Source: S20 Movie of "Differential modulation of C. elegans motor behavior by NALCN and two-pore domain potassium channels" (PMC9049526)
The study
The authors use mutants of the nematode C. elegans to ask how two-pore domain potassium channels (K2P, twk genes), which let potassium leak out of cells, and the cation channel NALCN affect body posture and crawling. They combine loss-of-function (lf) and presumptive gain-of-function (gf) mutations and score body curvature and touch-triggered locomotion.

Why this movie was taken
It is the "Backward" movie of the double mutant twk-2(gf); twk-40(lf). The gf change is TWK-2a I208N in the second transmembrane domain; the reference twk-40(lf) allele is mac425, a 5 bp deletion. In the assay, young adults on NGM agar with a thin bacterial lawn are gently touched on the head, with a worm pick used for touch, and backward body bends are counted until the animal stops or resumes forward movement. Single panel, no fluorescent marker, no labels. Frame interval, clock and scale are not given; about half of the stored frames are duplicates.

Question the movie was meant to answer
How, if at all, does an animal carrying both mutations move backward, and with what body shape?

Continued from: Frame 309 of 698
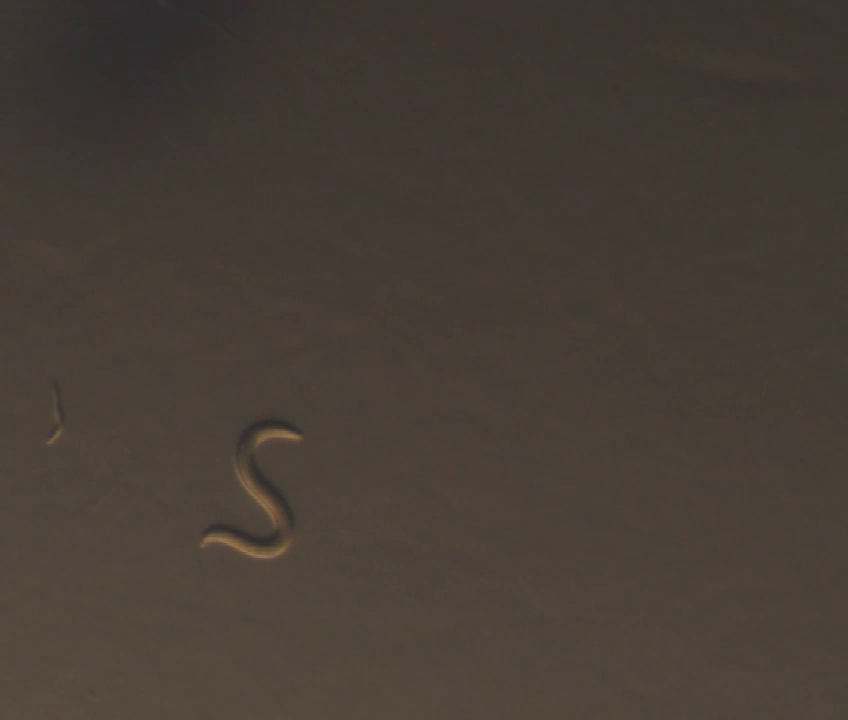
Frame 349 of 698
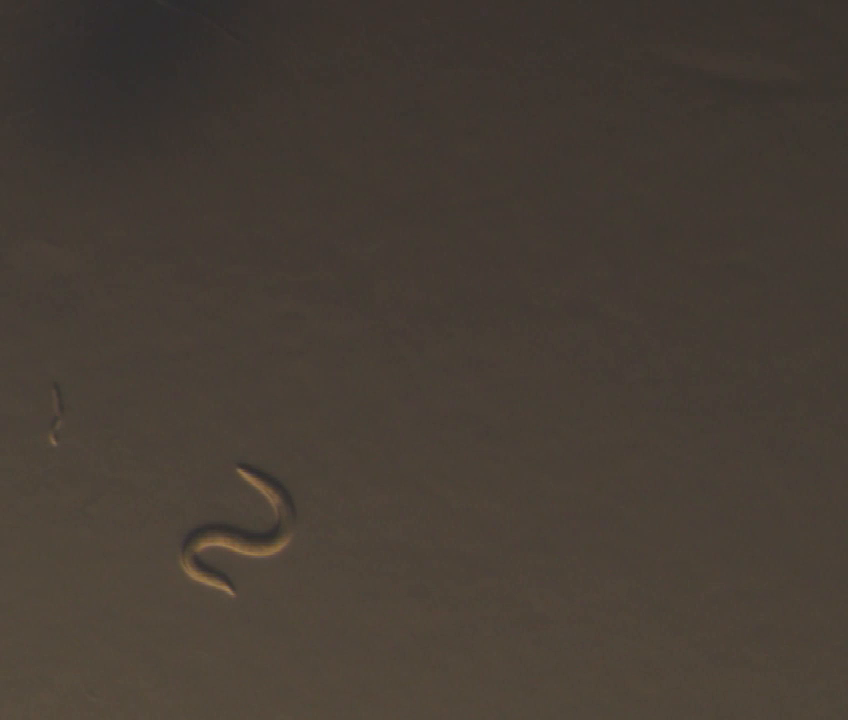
The double mutant's motor circuit delivers another alternating bend and still shows no sign of stopping: the animal advances about a third of its length in 40 frames, in fairly even steps. About ten alternating bends have now followed one another without a change of direction. The wild-type animal recorded in the same series makes about six bends before it closes into a turn, although its recording begins with the reversal already under way. A run this long therefore resembles the extended reversals of *twk-40(lf)*. Without TWK-40, the backward circuit probably stays depolarized long after the touch. Another possibility is that overactive TWK-2 cannot silence these cells unless TWK-40 is present.

The thin tail tip curls tightly first, before the region behind it deepens into a U and the tip extends beyond. This order suggests that the endmost muscles start the wave. The former mid-body bend, nearly fixed on the agar, now occupies the head-side third; the trailing head loses its old curve, straightens, then flexes into that bend. Mid-body bends now turn through about 145 degrees, deeper than wild type, but the body remains uncoiled.

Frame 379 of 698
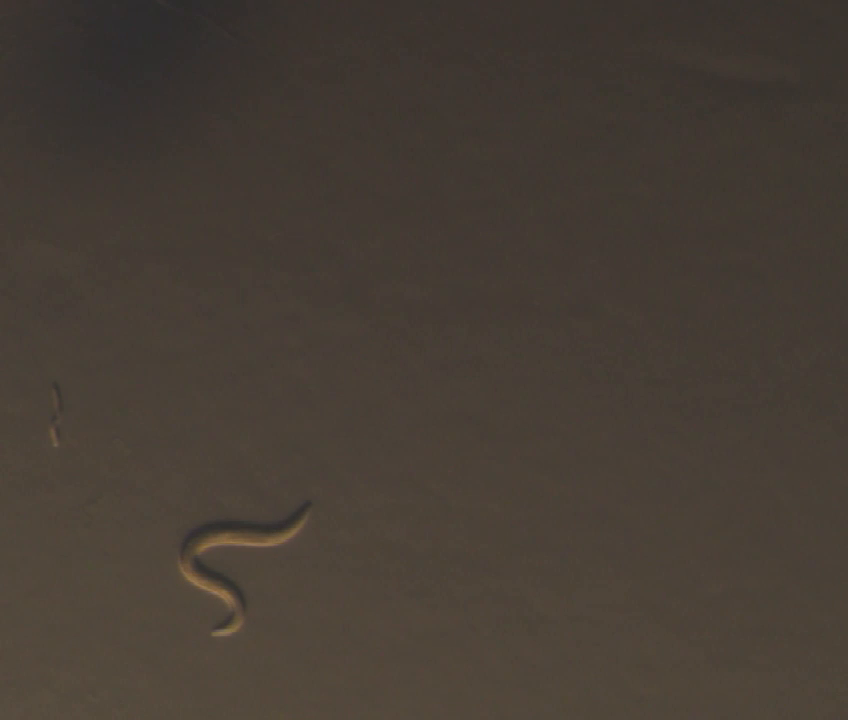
The double mutant's motor circuit starts another opposite bend without pausing, so the alternating drive persists, but travel is slower: about a fifth of a body length in 30 frames, roughly a quarter less per frame than in the last interval. This continues the slow decline since the touch and fits evoked drive waning, now that the pick is long gone.

The fine tail tip straightens past the existing U-shaped bend, curls the other way, then steadily deepens into a hook. The U holds its place on the agar while the body feeds through it, as expected if posterior A-type motor neurons are launching each wave.

The trailing head behaves differently. It keeps its curl while being drawn through the old curve, then abruptly swings outward and nearly straightens, leaving the track. Muscle relaxation as the wave runs out probably combines with release of stored bending, though an active head flick could look the same. A similar outward swing came at the same phase one full cycle ago, which favors a wave-linked cause. The body remains deeply bent but uncoiled.

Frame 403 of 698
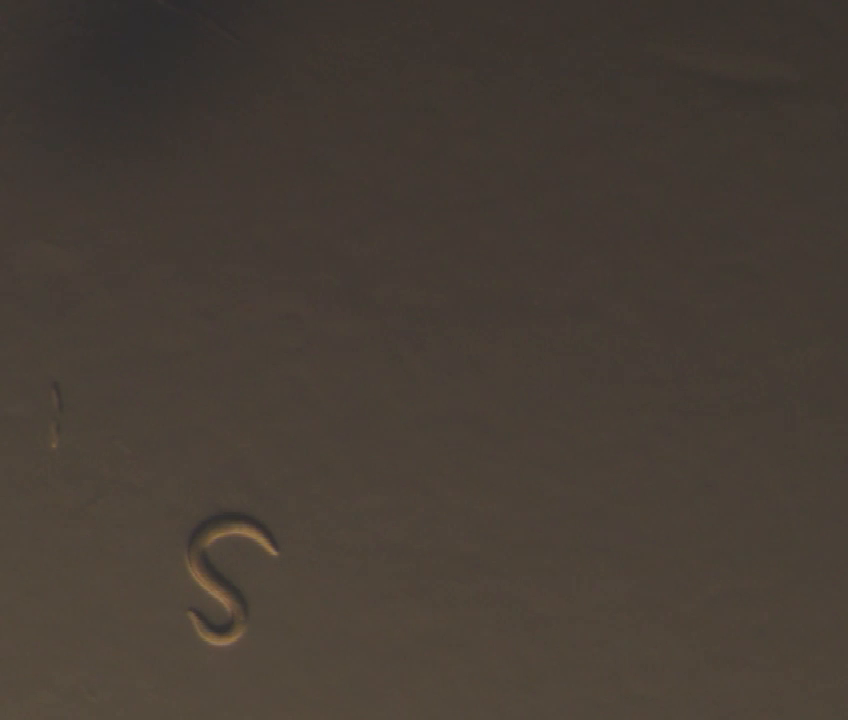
The double mutant's motor circuit hands an established bend on to the head while deepening the newest one, leaving the body in a clean S of two opposite curves. The hook at the leading tail becomes a full U as the body feeds through it, but no further bend has started. The animal advances only about an eighth of its length in 24 frames, the slowest stretch so far, so drive has dipped further or more effort is going into bending than into travel.

The bends support that second reading: a mid-body bend now turns the body through about 180 degrees, twice the early depth and beyond the wild-type reversal of the same series. This is where the animal comes to resemble twk-40(lf), whose bends in its own recording are similarly deep.

The angular mid-body bend stays nearly fixed on the agar but spreads into a rounded arc over the head-side half. There the head loses its outward curve, straightens, then sweeps sideways into the arc, cutting inside its old path. Passive following would have kept it on the track, so muscle on the inner side is probably being recruited as the wave arrives. None of the bends closes into a coil.

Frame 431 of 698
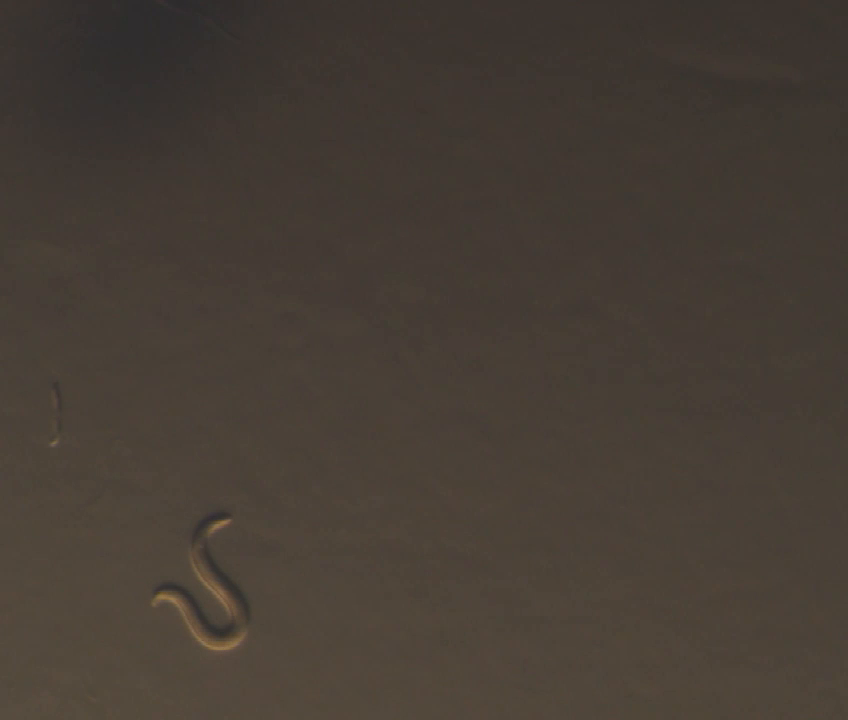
The double mutant's motor circuit begins the next half-cycle without pausing. The animal advances a little over a fifth of its length in 28 frames, faster than in the last interval and close to its pace before the recent slow stretch. That dip was therefore momentary, probably because the body was gathering into its deep S, and not the TWK-2 leak progressively shutting the circuit down. The spacing between bends nevertheless stays long, at about 60 frames, more than twice that at the start.

The leading tail first extends out of the U-shaped bend, then only its fine tip hooks to the opposite side. The U stays nearly fixed on the agar as it becomes the mid-body bend. Muscle at the very end has again switched sides first, consistent with the most posterior A-type neurons restarting the wave.

The trailing head mostly retraces its arc, which flattens gradually at the tip, probably as that muscle relaxes. It stays on the body's path here, so an abrupt outward swing is not an obligatory part of each half-cycle.

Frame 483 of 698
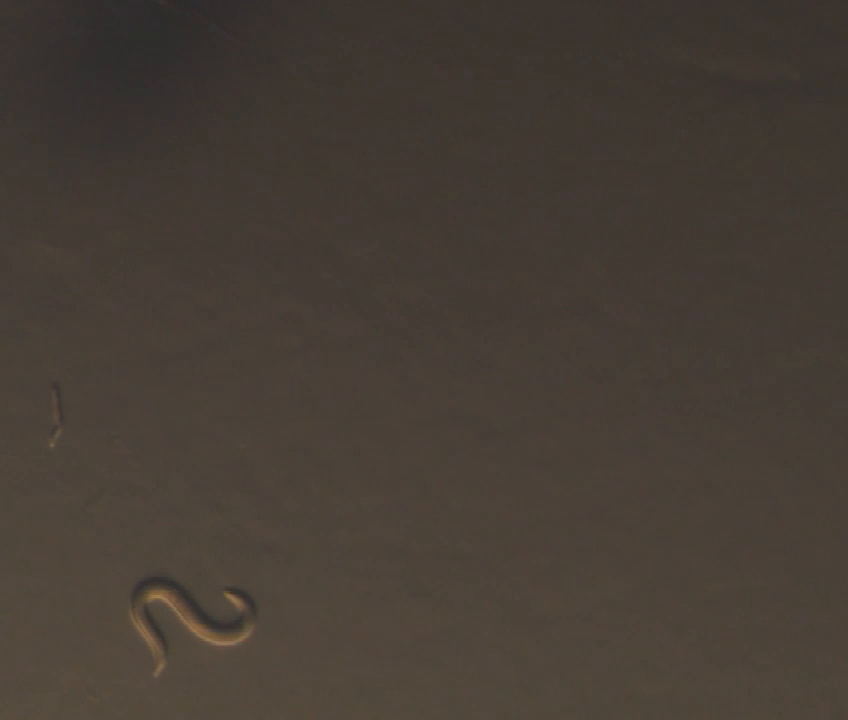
The double mutant's motor circuit completes another half-cycle and begins the next, so backward drive persists. The animal advances well over a third of its length in 52 frames, a pace in line with recent intervals and a little over half the early one. Bends are now about 60 frames apart, against about 25 at first, but each carries the animal about two fifths of its length, more than before. The circuit is cycling more slowly with bigger strides, which could come from touch-evoked drive fading while each muscle contraction lasts longer; the TWK-2 leak may also restrain the rhythm.

At the leading tail, the fine tip curls tightly first. The curl then opens into a deep arch as the body feeds through, and finally the tip kinks the opposite way, so the endmost muscles again switch sides ahead of their neighbours.

The trailing head straightens, follows the mid-body U, then hooks tightly inside its old path. Muscle there is probably contracting actively as the wave arrives, so amplitude is not lost along the body. The deep S still does not close.

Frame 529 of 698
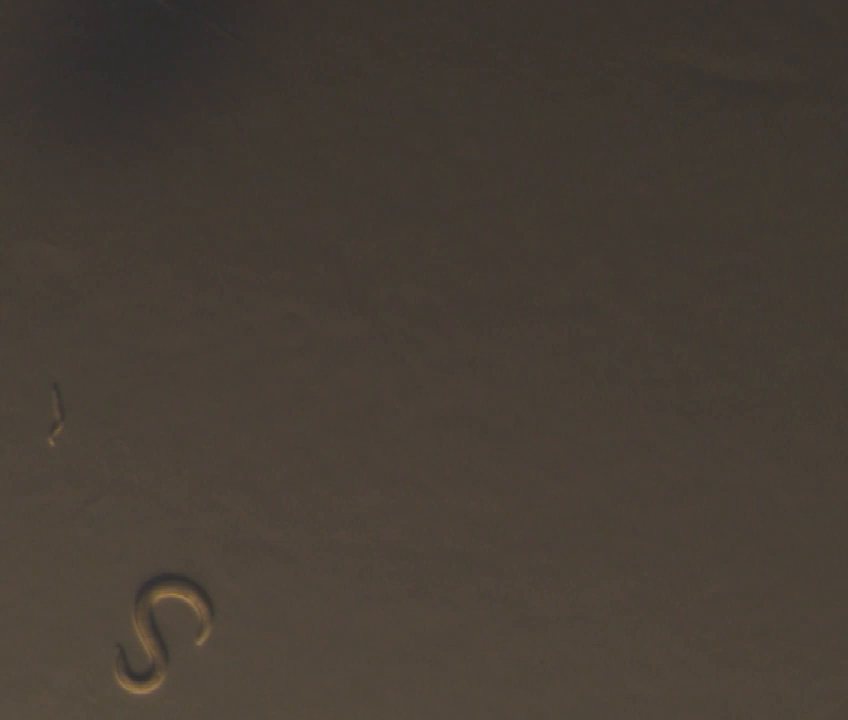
The double mutant's motor circuit completes another half-cycle, but more slowly. The animal advances about a quarter of its length in 46 frames, roughly a third less per frame than in the last interval, so the gradual decline since the touch continues. About thirteen alternating bends have now passed without a stop, carrying the animal more than four body lengths. Loss of TWK-40 restraint probably still outweighs the TWK-2 leak, at a lower drive than just after touch.

The kink at the fine tail tip grows smoothly into a full U as the body feeds through it, and the arch behind it stays nearly fixed on the agar while passing toward the head. The trailing head's tight hook opens, the end straightens, then it bends the other way, inside its old track. Muscle there is probably released on one side and recruited on the other as the wave arrives. Amplitude therefore survives along the whole body, giving a deep, uncoiled S.

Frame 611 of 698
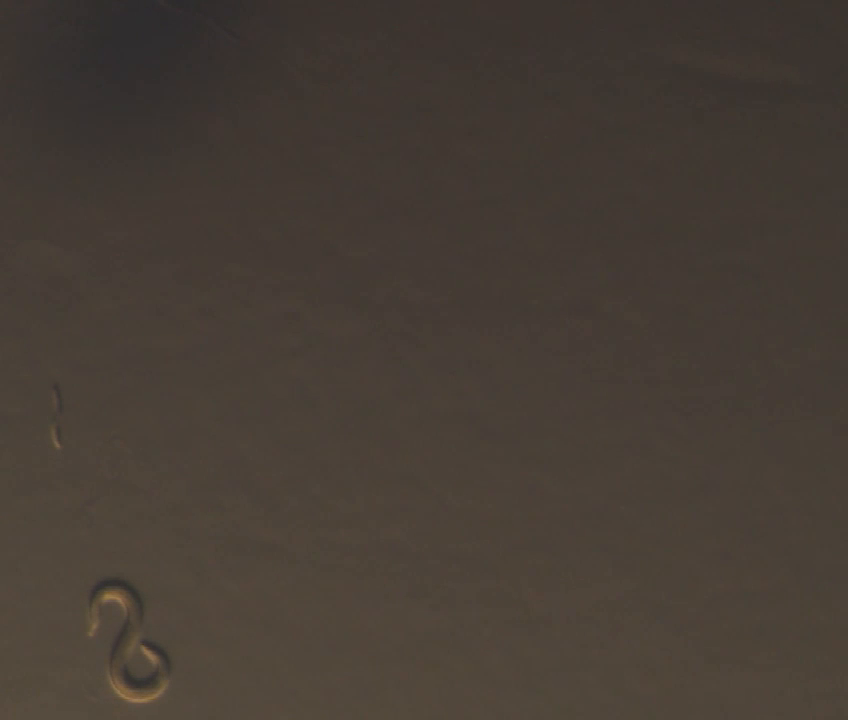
The double mutant's motor circuit keeps the alternating wave going, but the newest bend becomes deep enough for the body to touch itself. The U behind the tail closes into a teardrop loop as the tail-side limb comes up against the head-side half. No earlier bend in this run had closed. Similar loops form during reversal in the *twk-40(lf)* recording of the same series, but the wild-type animal does not close a loop until it turns. Excess excitatory drive to muscle is the probable cause, with the TWK-2 leak failing to cap it.

The loop is not a lasting coil. While still in contact, the fine tail tip hooks the opposite way, and that hook becomes the next full bend. The trailing head slides down past it and finally curls inward against the mid-body. A wild-type reversal often ends in an omega turn led by a deep bend of the head; here the tail still leads, so this loop is a reversal bend rather than a turn.

The animal advances a little under half its length in 82 frames, so the reduced pace holds.

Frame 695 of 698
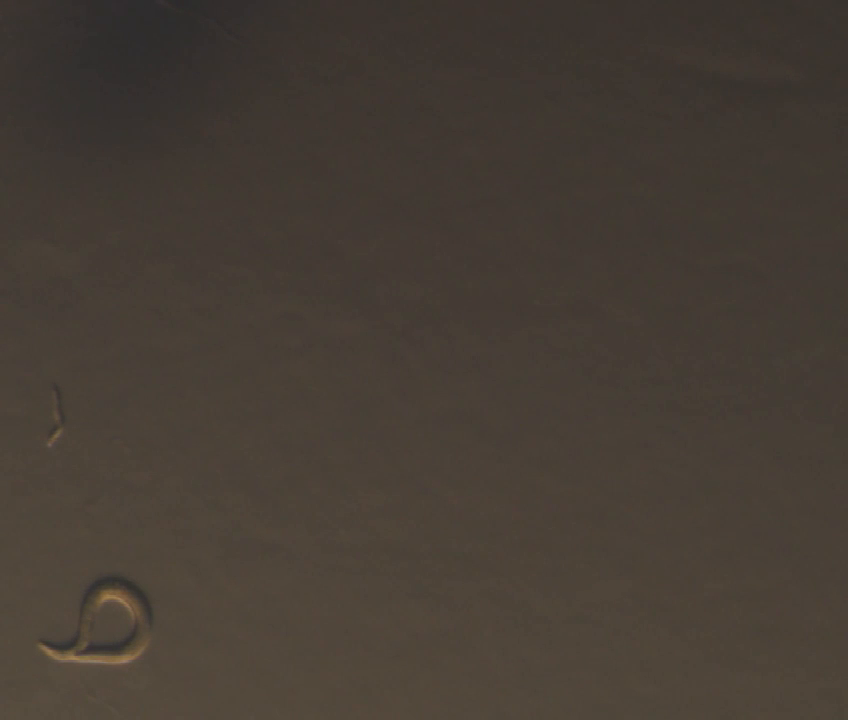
The double mutant's reversal stops, and the animal folds into a closed loop that resembles the omega turn ending many wild-type reversals. At first the fine tail tip extends past the U and bends the opposite way, carrying the body about a quarter of its length. The tail then stays nearly fixed, while the trailing end uncurls, straightens and sweeps round in the sense of the U until it meets the tail-side limb. It then slides along and across that limb, though overlap hides its tip.

As this end straightens, the terminal bulb of the pharynx stands out about a fifth of the body length from its tip, so the sweeping end is the head. The wild-type recording of the same series closes in the same way. AVA drive has probably dropped while head and neck muscles contract strongly on one side. In other work, touch-evoked reversals of four or more bends most often end in an omega turn, led by a steep ventral bend of the head as it restarts forward movement (PMC3614513). Which side is ventral cannot be seen here.

The movie ends with the loop still closed, before the turn opens into forward crawling. Losing TWK-40 is compatible with a long, coordinated and increasingly deep reversal despite the TWK-2 leak.

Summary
In *C. elegans*, head touch normally engages backward interneurons such as AVA and A-type motor neurons, while D neurons relax the opposite muscle, so bends travel from tail to head. Potassium leak restrains these cells. Here the *twk-2(gf); twk-40(lf)* animal holds moderate bends beside the pick (frame 1), then crawls away from it by frame 25. The terminal bulb of its pharynx shows inside the trailing end whenever that end straightens (frames 49–53, 97–105, 165–171 and 643–653), so the head trails and the movement is backward. Each bend stays nearly fixed on the agar as the body threads through, so contraction passes from tail to head with good grip. About thirteen alternating bends pass without a stop by frame 529, carrying the animal more than four body lengths. The rhythm slows gradually: successive bends are about 25 frames apart at first and about 60 by frames 400–480. Each bend still carries the body about a third of its length, rising to about two fifths. Meanwhile the bends deepen, from about 85 degrees of turning at mid-body to about 180 (frames 379–483), then to a transient self-touching loop (by frame 611). Finally the reversal stops and the head sweeps round into a closed, omega-like turn (frame 695). Missing TWK-40 probably keeps the backward circuit excitable despite the TWK-2 leak.

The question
Answered for this animal. The double mutant moves backward: it is neither paralysed nor limp, and it makes a long, coordinated reversal of alternating bends (frames 25–611) with the head, marked by the pharynx, trailing. Body shape changes along the way: bends are shallower than in the wild-type reversal of the same series at first (about 85 against 125 degrees), match it by about frames 249–309, and exceed it later, approaching the deep bends and loops of the *twk-40(lf)* recording. The result fits *twk-40(lf)* overcoming the paralysis reported for *twk-2(gf)*, but one animal per genotype cannot establish that, nor identify the responsible cells. Nor does it show whether losing TWK-40 outweighs the TWK-2 leak or removes something that TWK-2 needs.

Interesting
1. Bends deepen while the rhythm slows (frames 25–483), and distance per bend is kept. Bend depth and rhythm may be set separately, for instance by muscle drive and AVA drive, or slower cycles may simply give each muscle longer to contract. The trend is fairly certain, its cause is not; frame times are not given. Test by tracking curvature and speed in many animals, with calcium imaging of AVA and muscle.

2. The TWK-2 gain of function has little visible effect once TWK-40 is gone. K2P channels work as dimers, and some mammalian K2P subunits form mixed dimers (PMC5796001), so overactive TWK-2 might need TWK-40 in the same cells; this is a guess. Low confidence: TWK-40 loss could equally offset an intact leak. Test by recording leak current in AVA and motor neurons of single and double mutants.

3. The run ends in an omega-like turn of the head (frame 695), as in the wild-type recording, suggesting that the link from reversal to turning survives although the reversal is long. Moderate confidence, because the movie ends before forward crawling is seen. Test with longer recordings and imaging of AVA and turning neurons such as RIV and SMD.

